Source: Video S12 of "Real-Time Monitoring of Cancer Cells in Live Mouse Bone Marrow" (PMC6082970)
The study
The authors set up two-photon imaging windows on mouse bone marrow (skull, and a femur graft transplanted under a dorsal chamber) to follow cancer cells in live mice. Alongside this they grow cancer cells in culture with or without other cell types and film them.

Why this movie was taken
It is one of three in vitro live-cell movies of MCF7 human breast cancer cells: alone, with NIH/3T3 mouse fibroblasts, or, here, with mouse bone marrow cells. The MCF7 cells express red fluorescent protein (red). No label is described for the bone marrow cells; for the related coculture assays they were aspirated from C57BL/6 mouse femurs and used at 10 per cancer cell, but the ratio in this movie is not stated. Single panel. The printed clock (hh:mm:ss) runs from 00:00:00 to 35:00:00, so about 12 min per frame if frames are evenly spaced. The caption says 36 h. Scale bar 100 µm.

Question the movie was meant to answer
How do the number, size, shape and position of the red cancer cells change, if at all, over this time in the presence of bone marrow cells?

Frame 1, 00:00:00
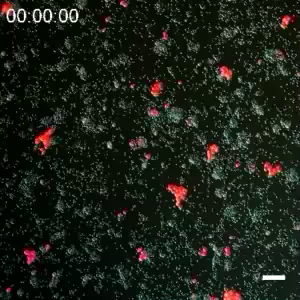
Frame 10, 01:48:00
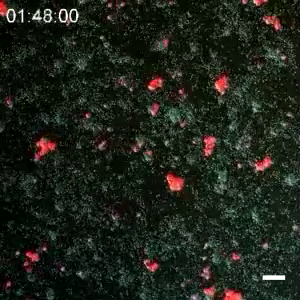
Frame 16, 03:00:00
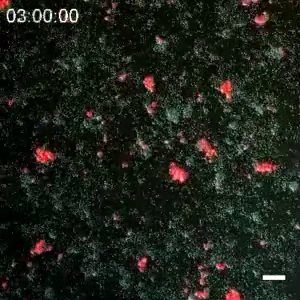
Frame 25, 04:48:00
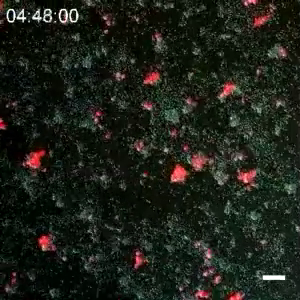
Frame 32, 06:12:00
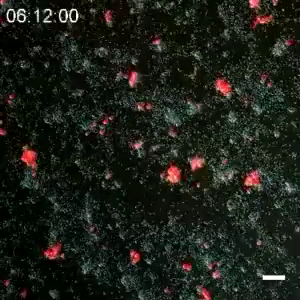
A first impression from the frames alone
With marrow present, cancer islands never flatten into a sheet. Seen: islands remain compact, lobed or chain-like to 35:00 with bare dish between them; covered area ended only about a quarter above its start. The notes report rapid flattening and about fivefold cover for MCF7 cells alone in the companion movie. Inference: marrow proteases such as cathepsin G, a coating of the dish by marrow cells, or nutrient competition could limit adhesion. Cancer-cell cover also began about five times lower here and there is one film per condition.

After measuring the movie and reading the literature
Cancer clumps barely spread among marrow cells
In the one film with mouse bone marrow cells, clumps of human breast cancer cells hardly gain area in the first hours, when the same cells filmed alone nearly double theirs, so part of what the paper plots as slow growth may be poor spreading.

What cannot be tested comes first. There is one film per condition, no density-matched control, and no marker of attachment, division or death. Every mechanism that the first reader offers (proteases, coating of the dish, nutrient use) is therefore untested.

What is seen: in 1 of 1 film with marrow cells, MCF7 islands never join into a sheet. Red cover goes from 2.6% to about 2.9% in 35 h, with a peak near 3.3%. Cells alone go from 11.9% to 76% in 32 h, and cells with fibroblasts expand about 3.8-fold. Drift, thresholds, brightness and marrow light over the islands do not explain this.

The difference starts early. In the first 6 h, islands with marrow gained area at 0.023 per hour (11 tracks) against 0.114 alone (25 tracks, p=0.004). MCF7 takes about a day to divide (established knowledge), so I infer that the early gap is mostly spreading. Low net growth, by arrest, death or loss, probably adds to it later.

Several results limit the claim. Area still rose in 9 of 11 marrow tracks, so spreading is slowed, not absent. Shape does not support early compaction by marrow: solidity fell in 10 of 11 tracks there and 18 of 25 alone, with no difference in slope. Some islands stretch into chains and arcs at about 10-29 h. In the paper's own stills, MCF7 alone also form rounded colonies (Figure S3C). Islands with marrow took larger 24-min steps, 11.0 against 5.2 um, in all 11 tracks, but over 2 h the difference was not significant. Looser attachment is thus only one reading.

Starting density was 4.6 times lower with marrow. Equally sparse tiles of the cells-alone film expanded by 4 h in 2 of 2 cases, against 1 of 10 with marrow. This argues against density as the whole cause, but two tiles beside dense neighbours are thin evidence.

The source paper already says that growth is remarkably decreased with marrow, shows the first and last frames (S3D) and plots fluorescence at about 1.5 against 10.4 (S3E). It does not discuss spreading, shape or motion. The nearest outside results are purified cathepsin G loosening and clumping MCF7 cells without serum.

Verdict: the contrast is real and mostly in the source. What remains new is small: a spreading gap within 6 h, in one film. Density-matched replicate wells with live marrow, killed marrow and conditioned medium, scored for attachment at 4 h and division separately, would decide it.

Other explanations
1. Lower starting density or plating/batch difference (about 25% together). For: S12 started 4.6 times sparser; only 1-2 independent sparse places exist in S10, and these gain cells and possibly factors from dense neighbours. S11 began from established colonies, so preparations were not matched. Against: those sparse places all expanded, and per-island slopes differ.

2. Growth arrest, dormancy or death alone (about 15%). For: Figure S3A,B,E. Against as sole cause: the gap exists by 4 h. Probably adds later; arrest, death and loss cannot be told apart here.

3. Artefact (<5%): drift, repeated frames, thresholds, brightness and marrow masking were checked.

Mechanisms within the best explanation, none tested:
- Cathepsin G (about 15%). For: purified enzyme loosens and clumps MCF7. Against: those assays were without serum, and this paper's stated medium has 10% serum; early compaction, its hallmark, is not shown here.
- Physical crowding or coating of the dish (about 25%). For: many marrow cells on the dish throughout. Against: islands cross gaps with few marrow cells and still do not form a sheet.
- Nutrient use (about 5%): does not fit an effect by 4 h.

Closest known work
Nearest: PMC6082970 (source, opened). Same films; restricted growth stated and plotted. Left as new: the gap in island area in 0-6 h, before division could explain it, and the larger short-step motion.

PMC2775934 (opened, passages): purified cathepsin G makes MCF7 on fibronectin form chains then compact clumps in 3-24 h. Same: compact MCF7 clusters. Differs: enzyme only, serum-free, adherent cells, no marrow.

PMC3996324 (opened, passages): cathepsin G weakens MCF7 adherence and causes E-cadherin-dependent aggregation. Same: poor attachment. Differs: no marrow cells, BSA medium.

PMC3418687 (abstract only): two-step mechanism of the same enzyme.

PMC9320268 (opened, passages): review of marrow stromal cocultures for breast cancer dormancy. Differs: adherent stromal layers.

PMC6098600 (abstract only): MCF7 dormancy on fibronectin; no fresh marrow cells.

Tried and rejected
My own first reading that islands round up with marrow while those alone flatten: dropped, since solidity fell in 10 of 11 marrow tracks and in 18 of 25 alone, p=0.68. Strong density matching: reduced to 1-2 independent sparse tiles in S10. Lasting extra mobility: kept only for 24-min steps; not significant over 2 h. Marrow light masking the red: rejected by the hole-filling mask. Drift, repeated frames, thresholds, brightness: rejected. Simple centroid tracking lost most islands by 12 h. In those tracks 3 of 4 marrow islands still present at 4 h were larger than at 0 h, which also goes against complete arrest of spreading. S11 not used for shape: established colonies, saturated display. Title/abstract searches found no film-based report of failed spreading with whole marrow.

